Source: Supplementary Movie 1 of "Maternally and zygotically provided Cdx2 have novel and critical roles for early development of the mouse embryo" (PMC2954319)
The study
The authors inject mouse zygotes with reagents that deplete the transcription factor Cdx2, both the maternally provided and the zygotic mRNA, then film the embryos in culture and follow every cell.

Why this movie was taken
It is one of three movies of embryos injected as zygotes with double-stranded RNA against Cdx2 (DsRed mRNA co-injected to check the injection); no control embryo is identified in this file. Left panel: DIC (transmitted light) view of the embryo. Right panel: 3D reconstruction of the same embryo made with SIMI Biocell tracking software; each ball marks the centre of one cell's nucleus. Colour code for all the movies: red, live cell; white, cell scored as just dead or about to die. In general, embryos were filmed from the 2-cell stage for about 72 h, every 15 min, on 15 planes; the exact span of this file is not stated. No clock or scale bar is visible in the two frames checked.

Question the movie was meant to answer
How do cell division, cell shape and arrangement, cell survival and overall development proceed in an embryo injected with Cdx2 dsRNA?

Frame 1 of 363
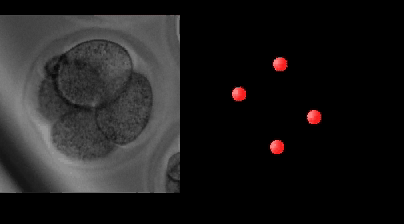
The embryo is at the four-cell stage and its cells have not yet compacted. Four large, granular blastomeres keep rounded outlines with clear clefts between them, so adhesion is still weak, and they sit in a roughly tetrahedral packing inside the zona pellucida. The small body wedged beside one blastomere is probably a polar body, since the tracking gives it no nucleus. All four tracked nuclei are scored as live, so any dsRNA effect has not yet cost the embryo a cell or prevented the first two cleavages.

In normal mouse embryos, blastomeres divide without growing, then at about the eight-cell stage flatten against one another through E-cadherin and polarise along the apical-basal axis. Later divisions place some cells inside, as future inner cell mass, while polar outer cells become trophectoderm, an epithelium that seals itself with tight junctions and pumps in fluid to form the blastocoel. Cdx2 supports trophectoderm identity and represses pluripotency genes such as Oct4 there. Because the dsRNA was injected at the zygote stage, it should target maternal as well as zygotic Cdx2 mRNA, testing whether early Cdx2 matters for division, polarity, survival and cavity formation. This frame cannot show how far Cdx2 has fallen, and no control is available for comparison.

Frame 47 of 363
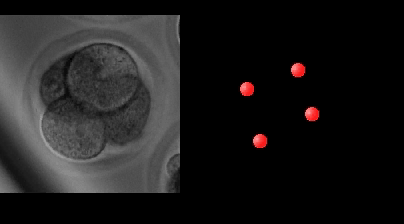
The embryo spends this whole interval in the four-cell stage. No blastomere divides or dies, and all four tracked nuclei stay singly represented and scored live. The cells appear to be in interphase: partway through, a clear nucleus with a nucleolus-like spot shows in at least one blastomere, and no cleavage furrow forms. They are probably replicating DNA and preparing for the third cleavage, which increases cell number without growth.

The blastomeres slowly rearrange, one rounding up and sliding outward while another slips further beneath its neighbour. The nuclei shift gradually with them, as expected for weakly adherent cells settling inside the zona, although some whole-embryo rotation could contribute. The outlines stay rounded and the clefts deep, so compaction has not begun, which is normal before the eight-cell stage. Over the partly hidden blastomere, the small polar-body-like body comes into view as a rounded outline with a ring and central dot.

A four-cell stage of roughly half a day is normal in mouse. Each fresh embryo image is held for nearly two movie frames, so at 15 min per image this interval covers only about 6–7 h. This pause is therefore no sign of a delay, Cdx2-dependent or otherwise.

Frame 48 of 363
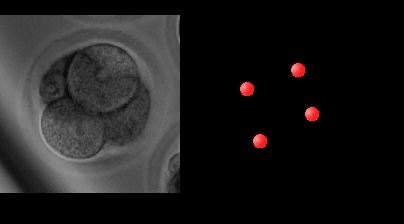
The embryo remains at the four-cell stage, with no event in this single step. The small rounded body over the partly hidden blastomere keeps its own outline, with a ring and central dot inside, as it has for several images; its edge makes a slight notch in the cell's outer contour. The body is only about a third of a blastomere's width, so an overlying polar body fits well. A cleavage furrow, in which an actomyosin ring pinches the cortex between separating chromosome sets, would be expected to cut across the whole cell and deepen; nothing here does.

The tracking still gives four live nuclei, but its picture has not refreshed in this step, so their unchanged positions say nothing new. The other three blastomeres keep their rounded outlines and deep clefts, with no furrow. The third cleavage has therefore not visibly started.

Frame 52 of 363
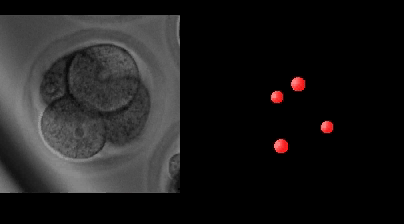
The embryo is still at the four-cell stage, with no division or death and all four nuclei scored live. The lower blastomere, nearest the small rounded body, is still in interphase: a compact, nucleolus-like spot is again distinct in it and persists. Nucleoli normally disassemble as a cell enters mitosis, so this cell has probably not yet begun the third cleavage.

No furrow forms in the partly hidden blastomere, and no second nucleus appears there. The small body with its ring-like interior simply persists, as a polar body or fragment overlapping the cell would.

The tracked nuclei shift markedly relative to one another while the blastomeres barely move, so this is probably a turning viewpoint or re-registration in the reconstruction rather than migration. The outlines remain rounded and the clefts deep, as expected before compaction, and nothing here points to a Cdx2-dependent effect.

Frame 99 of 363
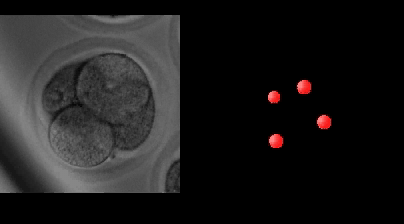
The embryo has still not begun its third cleavage. All four blastomeres stay undivided, with one live-scored nucleus each, so survival is intact while cell number stands still. The lower blastomere may be nearing mitosis: its nucleolus-like spot fades during the interval and is gone by the end, as the cell becomes more evenly granular and rounder. Nuclear disassembly would do this, but so would the nucleus leaving the focal plane, and no furrow has formed. A pale, nucleus-like spot still shows in the upper blastomere.

The ring with a central dot over the partly hidden blastomere persists inside its own small rounded outline, which favours an overlying polar body over that blastomere's own nucleus. The cells shift only slightly and their clefts stay deep, so compaction has not begun.

At 15 min per fresh image, with each image held for nearly two frames, the filmed part of the four-cell stage now spans about 14 h. The stage began before the movie, so this is a minimum, but it is close to a normal four-cell cycle and gives no clear sign of slow cycling.

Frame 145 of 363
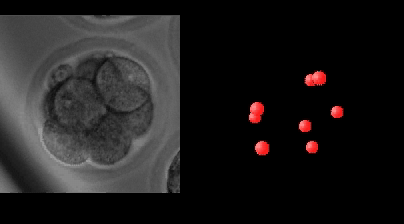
The embryo completes its third cleavage, going from four cells to eight with no cell scored dead. The four divisions are staggered over roughly 4 h at 15 min per fresh image: the lower blastomere and, judging from the tracked nuclei, the partly hidden one divide first, the right-hand cell follows, and the large upper blastomere goes last. That cell keeps a nucleolus-like spot while its sisters divide, then loses it and splits into two smaller cells, as expected for nuclear disassembly followed by cytokinesis. Earlier loss of the lower cell's spot therefore probably did mark approaching mitosis. The tracking doubles each nucleus a few frames before the blastomere is seen split, so the two views are slightly out of step.

The daughters rearrange into the freed space and nucleus-like spots reappear in some, suggesting a return to interphase. Their outlines remain scalloped, so compaction has not clearly begun, which is normal for a young eight-cell embryo.

The small ringed body is now fully separate and has no tracked nucleus, as expected for a polar body or fragment. The injected dsRNA has not blocked this division; whether it slowed it cannot be judged without a control.

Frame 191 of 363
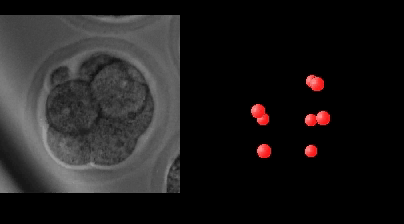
The embryo stays at eight cells and seems to be starting to compact, unevenly. The two lower blastomeres flatten against each other, so the cleft between them becomes shallower, their shared border is harder to follow, and the outer contour on that side smooths. This fits E-cadherin adhesion spreading contacts while cortical tension reshapes the cells, though neither is labelled. The two large blastomeres nearest the viewer keep rounded outlines and distinct borders, so compaction is far from complete.

All eight nuclei remain scored live; the uppermost pair merges into one ball only while one hides behind the other. Nucleolus-like spots in both large blastomeres suggest interphase. One right-hand nucleus moves toward its neighbour, mostly late, while the others barely shift, so this is probably local nuclear or cell repositioning, or a tracking adjustment, rather than a turned viewpoint.

The small untracked body loses its ringed interior and darkens as its edge blurs, which a polar body leaving the focal plane would do as readily as one degenerating. Nothing here shows that the dsRNA blocks early adhesion, but polarity and Cdx2 level are not visible.

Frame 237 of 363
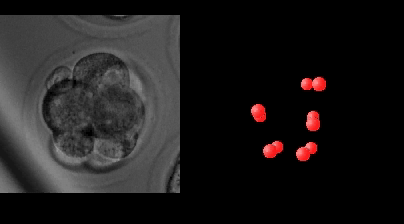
The embryo flattens its contacts further, then begins its fourth cleavage and loses that flattening locally. Early on, neighbouring cells on the right and below meet along straight borders and the outer contour smooths while nucleolus-like spots still mark interphase, so compaction seems to advance, although a change of focal plane helps to show it. The lower-left cell then rounds up, opening dark gaps around it, and divides; its lower-right neighbour keeps a nucleolus-like spot until just before it too rounds and splits. Mitotic rounding raises cortical tension and loosens contacts, so it explains the renewed lobes well; impaired adhesion could add to it, but without a control it cannot be tied to Cdx2 loss.

The tracking rises from eight to ten with none scored dead. It doubles each lower nucleus about 15 frames before the matching cell is seen to cleave, so events in the two views should not be paired frame by frame.

The other six tracked cells have not divided. The upper blastomere shows a clear nucleus with a nucleolus-like spot, so it is probably still in interphase. The untracked polar-body-like body regains a sharp outline and internal structure. Whether either division placed a cell inside is unclear.

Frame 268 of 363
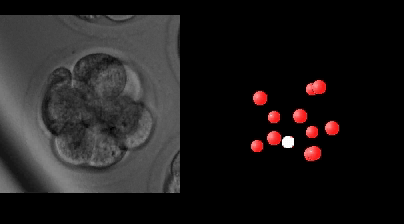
The embryo continues its fourth cleavage slowly and loses its first cell, according to the tracking. One right-hand cell divides early, taking the count from ten to eleven. The count then stalls until late in the interval, when a new nucleus appears at the lower left, probably from the deeper left cell, giving about twelve including the cell scored as dying. The upper pair remains undivided. Four of the eight cells have therefore divided.

That dying cell appears to be one of the lower-left daughters from the recent division, alive until just before. A failed mitosis, apoptosis or injection damage could explain this. The transmitted-light view shows no clear fragmentation, so the mechanism is unknown, and without a control it cannot be assigned to Cdx2 loss.

In the embryo itself, the large right-hand cell stays one dark mass well after its nucleus is scored as two, then abruptly gives way to a smaller round lobe. Because the tracking has been running ahead, this lobe is probably a daughter of that division, rounded at cytokinesis, rather than a cell losing adhesion. It partly settles back afterwards. The contour still stays scalloped beyond the eight-cell stage, when normal embryos are usually compacted. No cavity is evident; the pale area beside the upper blastomere may be an out-of-focus cell.

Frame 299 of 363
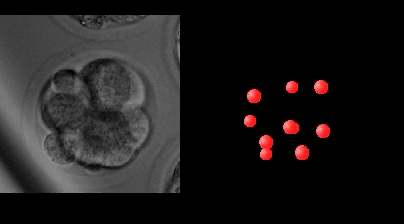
The embryo gains no tracked nuclei over this interval and seems to stall partway through the fourth cleavage. The cell scored as dying drops out of the tracking almost at once, leaving eleven live nuclei; apparent dips to ten fit one lower-right nucleus passing behind its partner. The upper pair drifts apart without gaining a member, so those cells still have not divided.

The large left blastomere shrinks early to a much smaller, dark, round cell with others beside it. This is probably the left-hand division already scored in the tracking, which runs ahead of this view, although focus may contribute.

The lower-left side then turns dark and ragged, and late on a small, granular lobe bulges from it and persists, while the two tracked nuclei nearest it swing into line. A poorly attached cell rounding outward, a bleb or remains of the cell just lost would all look similar. The lower and right-hand cells, by contrast, share a smoother contour with indistinct borders, suggesting local flattening, or overlap in depth.

Deep clefts remain elsewhere, so adhesion is uneven. The pale area beside the upper blastomere does not expand, so it gives no sign of a blastocoel. The stall and poor compaction could reflect Cdx2 loss or general ill health.

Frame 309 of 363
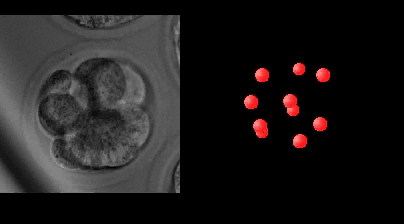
The embryo makes no further cells and loses none over this interval, so the fourth cleavage remains stalled. Ten live nuclei are separable as they shift; the lowest ball most likely still represents the two nuclei that came to overlap there, so about eleven cells remain alive. The nuclei move largely together, with a step midway that the embryo itself does not match, so this is mostly a turned viewpoint or drift, not migration.

The cells do change shape. The lower-left lobe gradually flattens and tucks back against its neighbours, favouring an attached cell or reversible protrusion over debris. The left blastomere becomes rounder and more sharply outlined, possibly from rising cortical tension before mitosis, though it does not divide. The lower cells keep a smooth shared contour, but deep clefts elsewhere show that adhesion is still uneven.

The pale area beside the upper blastomere widens. This could be early fluid accumulation, but a pale cell coming into view is equally plausible, and no sealed cavity is evident.

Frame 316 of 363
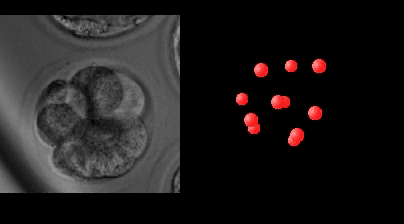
The embryo adds no convincing new cell and remains stalled partway through the fourth cleavage, with no death scored. An eleventh live nucleus appears beside the lowest one, but it emerges as a smaller, apparently deeper ball just as the other nuclei shift together, and no furrow forms in the lower cells. A nucleus that had been hidden behind its partner coming back into view therefore fits better than a division, and the live count stays at eleven.

The lower-left cell seems to settle further against its neighbours: its narrow lobe broadens and its border with the lower mass fades, mostly at the end. That could be spreading adhesion, but the embryo shifts in the same step and the nuclei move again, so tilt or focus could contribute. The left and upper blastomeres keep rounded outlines and clefts, so compaction remains uneven. The pale area stops widening, weakening the case for fluid accumulation.

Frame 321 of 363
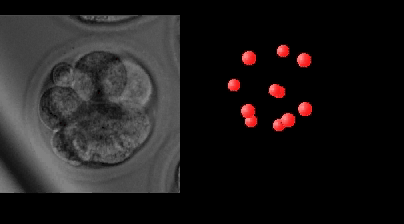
The embryo remains stalled partway through the fourth cleavage, with eleven live-scored nuclei throughout and no new death. The lowest nucleus moves clear of its partner, supporting two separate nuclei that had overlapped rather than a fresh division. The nuclei and whole embryo drift the same way, and the central pair separates then overlaps again, so much of this movement is drift or tilt rather than migration.

At the upper left, a small, dark lobe becomes a distinct sphere with a cleft around it. It lies where the untracked polar-body-like body has been and is the same size, about a third of a four-cell blastomere's width, so a polar body coming into focus is the likeliest reading rather than a cell rounding up. The lower cells keep a smooth shared contour, while clefts persist on the left, so compaction remains uneven.

The pale area beside the upper blastomere now shows faint internal granularity within a rounded outline. A pale cell therefore fits better than fluid accumulation, and there is still no convincing blastocoel.

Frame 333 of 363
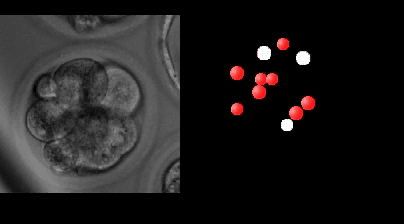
The embryo now loses viability sharply: three of its eleven tracked cells are scored as dead or dying, all after a long stretch in which every nucleus was scored live. Two are at the top and one at the bottom, so death is not confined to one neighbourhood. The dying cells do not obviously fragment in transmitted light, so apoptosis, failed mitosis and general decline all remain possible. Their near-simultaneous scoring may partly reflect when the observer judged them lost.

The lower-left cell now stands out as a distinct sphere, and the smooth lower contour breaks into lobes. This could mean loosening contacts, but it appears straight after the whole embryo jolts in the field and returns, so a changed tilt or focal plane may explain much of it. Rounding before division could look similar, but no clear new cell emerges. The nuclei jump to a new arrangement in the last step, more than the embryo moves, so a turned viewpoint or updated tracking is likely.

The pale region shows a nucleus-like spot, confirming a cell rather than a cavity. By position it best matches the upper right nucleus now scored as dying. Cdx2 loss could contribute, but no control establishes that.

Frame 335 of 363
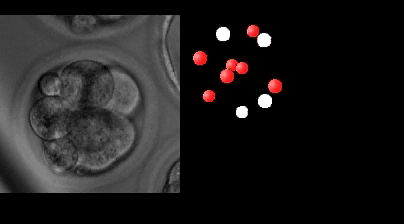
The embryo loses another cell: a fourth of its eleven tracked cells is now scored as dead or dying, leaving seven live, with no division to replace them. The newly scored cell lies beside the lower cell already scored as dying, so death is now clustered there, as well as among the upper cells. Shared damage or common ancestry could explain this, as could chance at such small numbers.

The lower cells blend into one large mass with a smooth outer edge, and their coarse granules and borders fade. Because this region holds cells being scored as lost, swelling or failing membranes may contribute, but the change is complete within one or two fresh images, so a shift of focus is at least as likely. Elsewhere the left blastomere stays round, with a sharp cleft below the pale upper cell, so the embryo is not compacting as a whole and no cavity appears.

The nuclei jump together in the last step while the embryo barely moves, so that is not migration. Decline now outweighs proliferation, but the role of Cdx2 remains untested here.

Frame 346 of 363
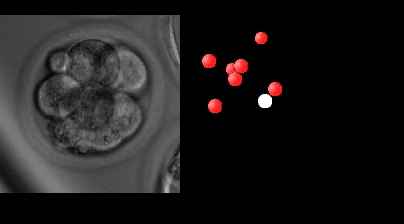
The embryo keeps declining. Of the four cells scored as dying, three drop out of the tracking almost at once, leaving eight nuclei, all live-scored. One lower-right nucleus is then scored as dying midway, so seven live cells remain and no division replaces those lost. It keeps the fourth dying cell's exact place beside the same right-hand neighbour, so it is almost certainly that cell, scored live for a few frames and then dying again: one death, not two.

The lower-left cell looks unhealthy but is not clearly lysing: its coarsely granular body has a ragged edge with small bead-like bodies along the margin in some images, yet its round outline shows again in others between them. Blebbing or debris beside an intact cell would fit, with focus adding to the change, and the tracking does not clearly identify this cell as one of those lost. The large lower mass resolves into a dark, round cell and a paler lobe behind a cleft, so its earlier merging was mostly overlap or focus rather than swelling. The remaining upper cells stay rounded, with no compaction or cavity.

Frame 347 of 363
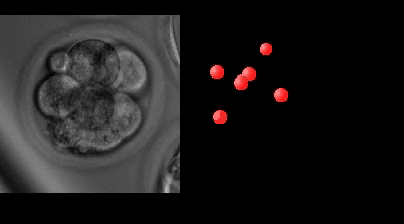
The embryo loses the lower-right cell scored as dying: its nucleus drops out of the tracking in this single step, with no new death scored. Six live nuclei are plainly separable, and a bulge behind the central pair is probably the seventh, so live number has most likely held.

The transmitted-light picture has not refreshed in this step, so it cannot show whether that cell lysed, was extruded or simply stopped being followed; removal from the tracking is the observer's judgement that it is dead. The remaining nuclei all shift the same way, as a change of viewpoint or registration would make them, and not as separate cells migrating.

The lower-left nucleus, near the granular region, acquires a sharp two-toned face, as if two nuclei nearly coincided. That could be a division just being scored or a display artefact, and the unrefreshed view cannot decide. Nothing here indicates compaction or a cavity.

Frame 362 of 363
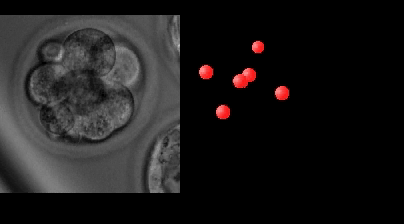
The embryo reaches the end of the movie arrested, with seven live-scored cells, no new division and no further death. Its last new nucleus appeared roughly 14 h earlier, at 15 min per fresh image. A third nucleus repeatedly emerges from behind the central pair, confirming the hidden seventh cell. The lower-left nucleus loses its two-toned face at once without gaining a partner, so that was overlap or a display artefact, not division.

The lower-left cell's round outline sharpens, blurs and returns, so it is probably still intact, with focus or debris obscuring it. The pale upper cell briefly shows a dark, nucleolus-like spot. Its position has had no tracked nucleus since the upper cells were scored dying, so it is probably one of the cells counted as dead, which has kept its outline without lysing; the spot could be a nucleolus or condensed chromatin. The lower and right-hand cells come to share a smoother border, through local flattening or overlap, while deep clefts persist elsewhere.

Overall, the embryo completed the third cleavage, stalled in the fourth, then lost cells without compacting fully or forming a cavity. Failed division, adhesion and survival could follow Cdx2 depletion, but this embryo alone cannot exclude injection damage or poor culture.

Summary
A cleaving mouse embryo divides without growing. Normally it compacts through E-cadherin adhesion from about the eight-cell stage, then builds a trophectoderm that seals and pumps in fluid. This embryo began that programme but did not finish it. Its four weakly adherent blastomeres remained undivided through frame 99 and had become eight, by staggered divisions, by frame 145. The lower cells flattened against one another around frame 191, and contacts flattened further until about frame 220, but the contour broke up again as two lower cells rounded and divided (by frame 237). The fourth cleavage then stalled: four of the eight cells divided, taking the tracked count to about twelve, including one dying cell (frame 268), and it then settled at eleven live cells. Three cells were scored as dying by frame 333 and a fourth by frame 335, leaving seven live cells at frame 362. Full compaction and a blastocoel never appeared. The file holds only about 204 fresh embryo images in its 363 frames, so at 15 min per image it spans about 51 h. The four-cell stage then lasted at least 14 h and the third cleavage was spread over about 4 h, neither clearly abnormal; the last new nucleus came about 14 h before the end. The tracking runs ahead of the embryo view, by a few frames at the third cleavage and about 15 at the fourth.

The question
The movie answers partly. It clearly shows that this dsRNA-injected embryo completed its third cleavage without scored death (frames 99–145), stalled in its fourth (237–321), and lost five cells, mostly late (268, 333–346). Adhesion was uneven and transient, and development ended without a cavity (191, 299, 362). Exact counts are limited by overlapping nuclei. The movie alone cannot show whether Cdx2 loss caused this: Cdx2 level, polarity and lineage markers are not visible, and it contains no control. In the paper's companion movie, an embryo given the dsRNA plus rescuing Cdx2 mRNA smooths into a compact eight-cell ball and later forms a blastocoel, which argues against injection or culture alone, though it is one embryo. Independently, 69% of maternal-zygotic Cdx2 knockouts arrested as morulae, with cell death at that stage, whereas an earlier study reported no such early requirement (both discussed in PMC4319684). This embryo's arrest and deaths fit a role for Cdx2 before blastocyst formation but stop earlier than most of those knockouts.

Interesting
1. Division stopped unevenly. Lower cells entered the fourth cleavage by frame 237, while the upper pair showed no division afterwards. Unequal cell-cycle arrest or uneven inheritance of damage could explain this. I am moderately sure of the pattern, not the cause. Live histone and cell-cycle reporters, with γH2AX staining, would test it.

2. Adhesion began locally, then receded (191, 237). Mitotic rounding explains the timing of the loss, since the contacts opened as the lower cells divided; the later failure to re-flatten could mean contacts that never matured. I am moderately sure of the shape change; overlap in depth and focus complicate it. E-cadherin and myosin imaging, with aPKC staining, could separate these, compared with control dsRNA and rescue by dsRNA-resistant Cdx2.

3. One upper cell became pale beside darker, granular neighbours but kept a rounded outline and a nucleus-like spot (333, 362). Its position best matches an upper nucleus scored as dying by frame 333 and then dropped, so it may be a dead or dying cell that swelled without fragmenting; it could also simply be less densely packed with organelles. I have low to moderate confidence, since focal depth also alters contrast and it looked pale long before it was scored. Membrane-permeability dye, active caspase and mitochondrial labels in z-stacks would help.

